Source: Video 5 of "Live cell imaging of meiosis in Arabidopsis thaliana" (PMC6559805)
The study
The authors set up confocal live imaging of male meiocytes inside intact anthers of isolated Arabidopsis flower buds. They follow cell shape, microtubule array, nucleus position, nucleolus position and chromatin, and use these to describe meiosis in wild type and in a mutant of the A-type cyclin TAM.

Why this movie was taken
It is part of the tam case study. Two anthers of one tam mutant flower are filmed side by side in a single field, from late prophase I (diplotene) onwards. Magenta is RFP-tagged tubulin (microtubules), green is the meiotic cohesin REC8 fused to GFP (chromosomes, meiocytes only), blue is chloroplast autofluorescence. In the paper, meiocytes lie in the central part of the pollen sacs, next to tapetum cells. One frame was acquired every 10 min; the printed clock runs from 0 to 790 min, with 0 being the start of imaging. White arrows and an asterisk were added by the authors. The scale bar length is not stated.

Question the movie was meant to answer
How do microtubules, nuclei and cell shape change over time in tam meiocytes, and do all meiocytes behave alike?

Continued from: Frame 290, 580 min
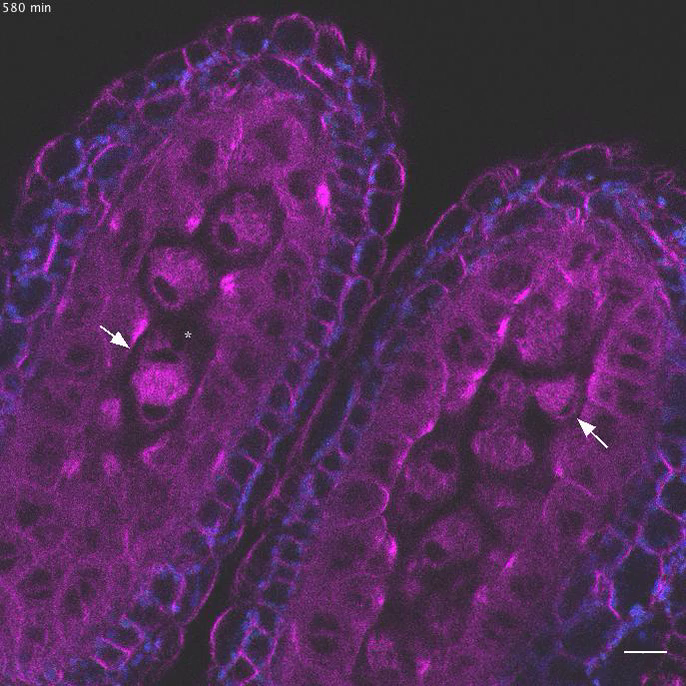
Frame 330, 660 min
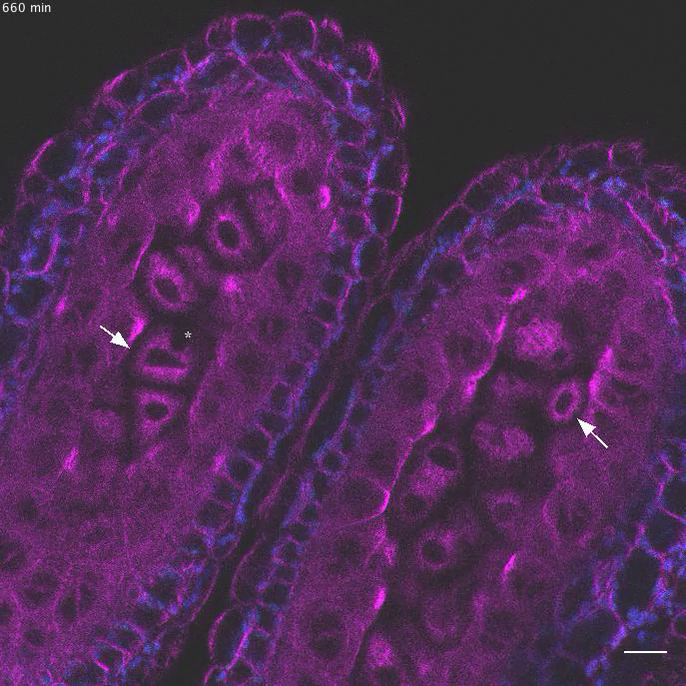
The left marked meiocyte has divided into two cells after the first division. The tubulin band between its nuclei narrows sideways and brightens into a dense column by 620–630 min. At 640 min a thin tubulin-free line enters from both edges, leaving a bright bridge in the middle, and by 650 min a continuous dark gap separates two daughters, whose nuclei are ringed by microtubules. This supports the phragmoplast-like reading at 580 min: the array probably delivered wall material to its midline, then disassembled as microtubules returned to the nuclei. The narrowing and the last central bridge suggest that the wall closed inward from the edges.

Wild-type Arabidopsis male meiocytes normally delay wall formation until the end of the second division (PMC12589714), so this cell has formed a dyad early, as expected if CDK activity falls too low without TAM.

Nearer the left tip, tubulin beside two nuclei condenses, then becomes rings by 640–660 min; their sisters are probably out of section. The right marked cell's wedge also becomes a closed ring. Elsewhere in the right anther, one meiocyte still has tubulin between two nuclei, so cytokinesis is staggered too.

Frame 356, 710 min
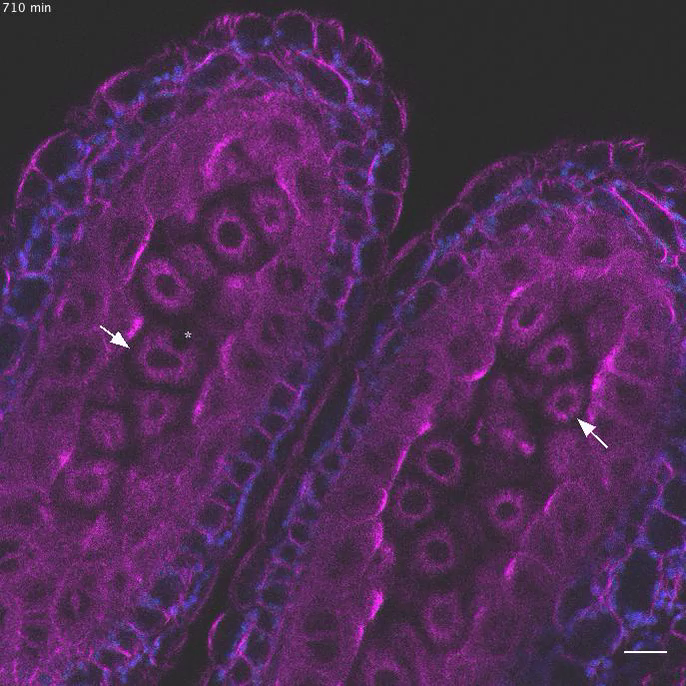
Cytokinesis is spreading through the right anther, while daughter cells settle into an interphase-like state with microtubules around each nucleus. The meiocyte that still had tubulin between two nuclei at 660 min loses that band by about 680–690 min, and a dark gap then separates two evenly ringed nuclei: another dyad. Its neighbour toward the centre is later. Its broad tubulin mass breaks up by 670 min and narrows to a bright bar by 680–690 min. By 710 min the bar is a small remnant, with a second small tubulin body on the opposite side of the same cell. This is consistent with an uneven dismantling of a phragmoplast, though small extra nuclei could look similar.

Nearest the tip, a tubulin mass condenses by 680 min and a dark line crosses the cell by 700 min. At 710 min two ringed nuclei lie on its two sides; they are probably its daughters, although the plane also shifted at this step.

In the left anther, the marked cell's visible daughter nucleus relaxes from flattened to rounder, and its sister's fading is probably depth. Rings nearer the tip also become more even.

No second spindle is visible, which fits exit after meiosis I without TAM, but a pause before meiosis II is not excluded.

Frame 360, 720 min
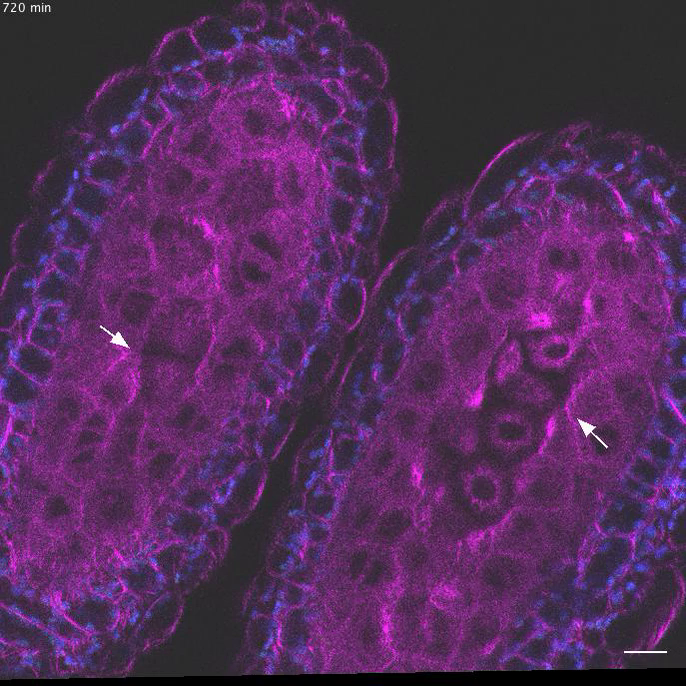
The meiocytes cannot be judged to have advanced here, because the plane has jumped to a different depth and epidermis, wall layers and tapetum all change outline together. In the left anther the section runs mainly through tapetum and only grazes the meiocytes. They appear as cells without a clear nucleus, two of them separated by a straight tubulin-poor wall beside the arrow, but the jump prevents matching them to the marked dyad. The slice shows that the tapetum also covers the meiocytes above or below, enclosing them as a nutritive jacket. Several of its cells show paired tubulin-free nuclei, supporting the binucleate state noted at the start.

The right anther is still cut through the edge of its meiocyte column, but its marked cell is also gone, and the arrow now points to a tapetal border. The few nuclei in view are closely ringed by microtubules, so the interphase-like state probably extends to this depth. The elongated tubulin body nearer the tip could be a grazed ring or a remnant of a division array, and is not good evidence of a second spindle. Whether meiosis II follows remains open.

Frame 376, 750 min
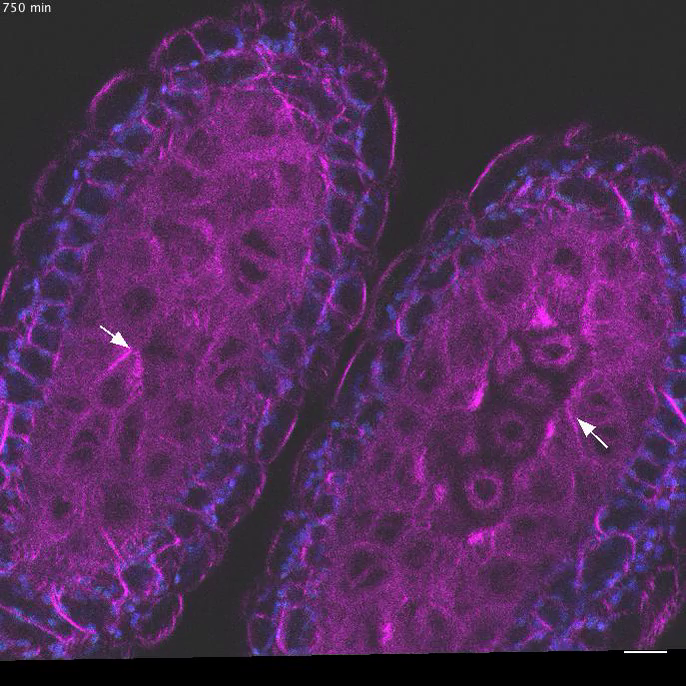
The right anther's daughter cells are holding their interphase-like state, with microtubules still gathered around each reformed nucleus. The elongated tubulin body left in doubt at 720 min opens into a small ring around a dark centre at 730 min. It was therefore most likely a grazed perinuclear array rather than a spindle or division remnant. Between the ringed nuclei, a diffuse patch of tubulin also resolves into a ring by 740–750 min; slight refocusing explains this more simply than new assembly. Broad tubulin-poor gaps still separate the cells, probably the callose-rich walls that normally isolate meiocytes.

Bright tubulin wedges persist where tapetal cells border these gaps, so they probably belong to the tapetum's cortical arrays rather than to meiotic spindles. In the left anther, meiocytes grazed at 730 min show only their dark-bordered edges, and by 750 min the section is almost wholly tapetum, so its dyad cannot be followed.

No second spindle appears in the visible cells, which strengthens the case for a pause or exit after meiosis I, without yet distinguishing them.

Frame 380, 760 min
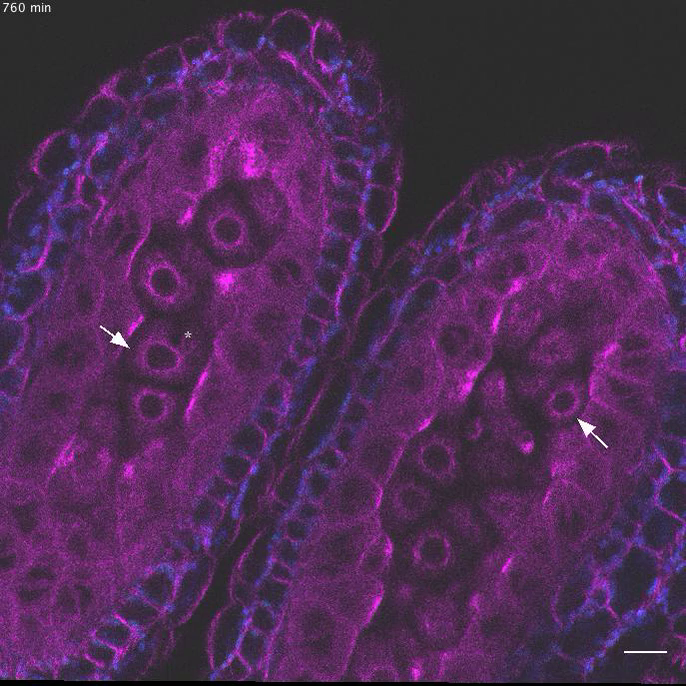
The daughter cells in both anthers are still in an interphase-like state, with microtubules evenly ringing round nuclei about 110 min after the left marked cell divided. The plane has jumped back into the meiocyte column, so these rings have been revealed rather than newly built. In the left anther, the marked nucleus and the one just farther from the tip lie either side of a narrow tubulin-poor gap. They are probably the two daughters of the marked dyad, although the break in tracking prevents certainty. Two nuclei nearer the tip are ringed just as evenly, so the earlier differences in timing have largely converged.

The right marked cell also shows a closed ring, without the wedge or cap it carried in prophase. Nearby, a compact tubulin spot beside a tiny dark centre lies where a late-dividing meiocyte's tubulin bar had shrunk to a remnant at 710 min, and a smaller body still lies across the same cell. They are therefore probably persistent structures, either lasting remnants of the array or small extra nuclei. Bright tubulin along tapetal faces bordering the chamber supports a tapetal cortical origin for the earlier wedges.

Still no spindle is visible at this better depth, favouring a prolonged pause or exit after meiosis I.

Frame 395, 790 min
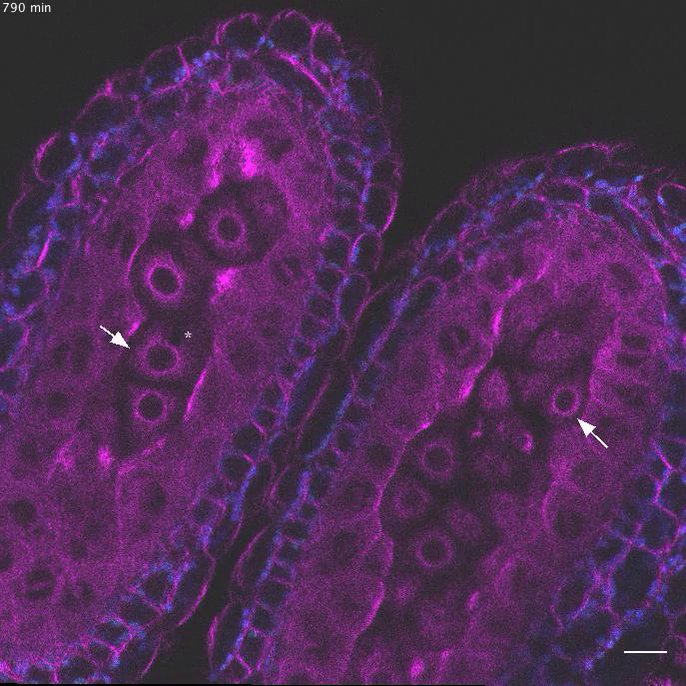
The daughter cells hold their interphase-like state to the end of the recording, about 140 min after the left marked cell divided. Microtubules still ring round, tubulin-free nuclei in both anthers, and no cap, spindle or new division array forms. Small changes in ring brightness and size come and go with focus.

The compact tubulin spot near the right marked cell and its smaller partner across the same cell keep their places to 790 min, the larger one now curving beside a dark centre. Lasting remnants of the division array or small extra nuclei both fit; a new spindle does not. Beside the left anther's tip-most nucleus, a diffuse tubulin patch within the same dark border is probably its sister cell cut near the edge.

In the study's wild-type movie, second spindles appear about an hour after the first disperse. Here none appears about 260 min after the marked left spindle dispersed, so exit after meiosis I is likely. Most tam mutants stop at dyads, but the tam-1 allele only delays the second division (PMC2887465), so a longer pause cannot be excluded. In this movie, tam meiocytes differed most in microtubule polarity and in the timing of cytokinesis, yet the visible cells converged on the same ringed state.

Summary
In each pollen sac, tapetum surrounds male meiocytes, which normally reorganise their microtubules under cyclin-CDK control. At 0 min, tam meiocytes are in prophase I, with REC8 faint in round nuclei; it fades to a trace by about 290–350 min, through cohesin release or bleaching. Microtubules encircle the marked nuclei by 50 min, then mass on one side of many nuclei from about 130–180 min, while others keep even rings. This state lasts until about 430 min, when the marked left cell's cap has become two prongs.

Most nuclear envelopes in view probably break down between 430 and 460 min, as tubulin fills the former nuclear space and spindles form. The marked left spindle lasts about 80–90 min, against about 50 min in the wild-type movie. Most spindles disperse from about 510 to 560 min, and paired daughter nuclei appear by 540–580 min. Phragmoplast-like arrays then narrow, and the marked left cell divides by 640–650 min, with others following by about 710 min. Daughter nuclei still carry even microtubule rings at 790 min. No second spindle appears about 260 min after the marked left spindle dispersed, whereas wild-type meiocytes build one within about an hour. Exit after meiosis I is likely, but a very long pause remains possible.

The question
The movie answers much of it. Microtubules pass from rings to caps (220 min), spindles (450 min), inter-nuclear arrays (580 min) and rings again (660–790 min). The wild-type movie shows crescents first, then even rings kept until spindles form, so caps forming after rings are probably a tam feature. Nuclei stay intact beneath the caps, sometimes displaced or flattened, then disappear and reform in pairs. Cell shape is hardest to judge because boundaries are faint, but the left dyad is clear by 650 min.

Meiocytes do not behave alike. They differ in cap formation and orientation (220 min), envelope breakdown (450 min) and cytokinesis (660 min), before most visible cells converge (790 min). Focal jumps and weak REC8 limit conclusions about segregation and final fate, and the controls come from other flowers.

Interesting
1. Neighbouring cells point their caps in different directions, and one cap splits into prongs before breakdown (430 min). The other tam movie shows similar lobed caps; the wild-type movie shows none. Microtubule assembly may be running ahead of nuclear entry, with cell-autonomous polarity. I am confident of the caps, less of the cause. Volumetric imaging with EB1 and envelope markers, in tam and wild type, would test this.

2. Envelope breakdown is spread over about 40 min (430–470 min) and spindle dispersal over about 50 min (510–560 min); the first cells in were among the first out, and the last cell in was last out. Staggered exit may therefore be largely inherited from entry, while cytokinesis, roughly 110–150 min after exit, varies more. Confidence is moderate, given one flower and incomplete tracking. More flowers and a CDK activity reporter, with cytoplasmic connections blocked, would test this.

3. Tubulin on the right anther's tapetal faces bordering the meiocytes brightens from about 400 min, peaks at 500–600 min and is back near its starting level by 790 min. The tapetum may briefly polarise secretion toward dividing meiocytes. Confidence is low, because depth changes. Tapetum-specific tubulin, a secretion marker and callose staining would test it.

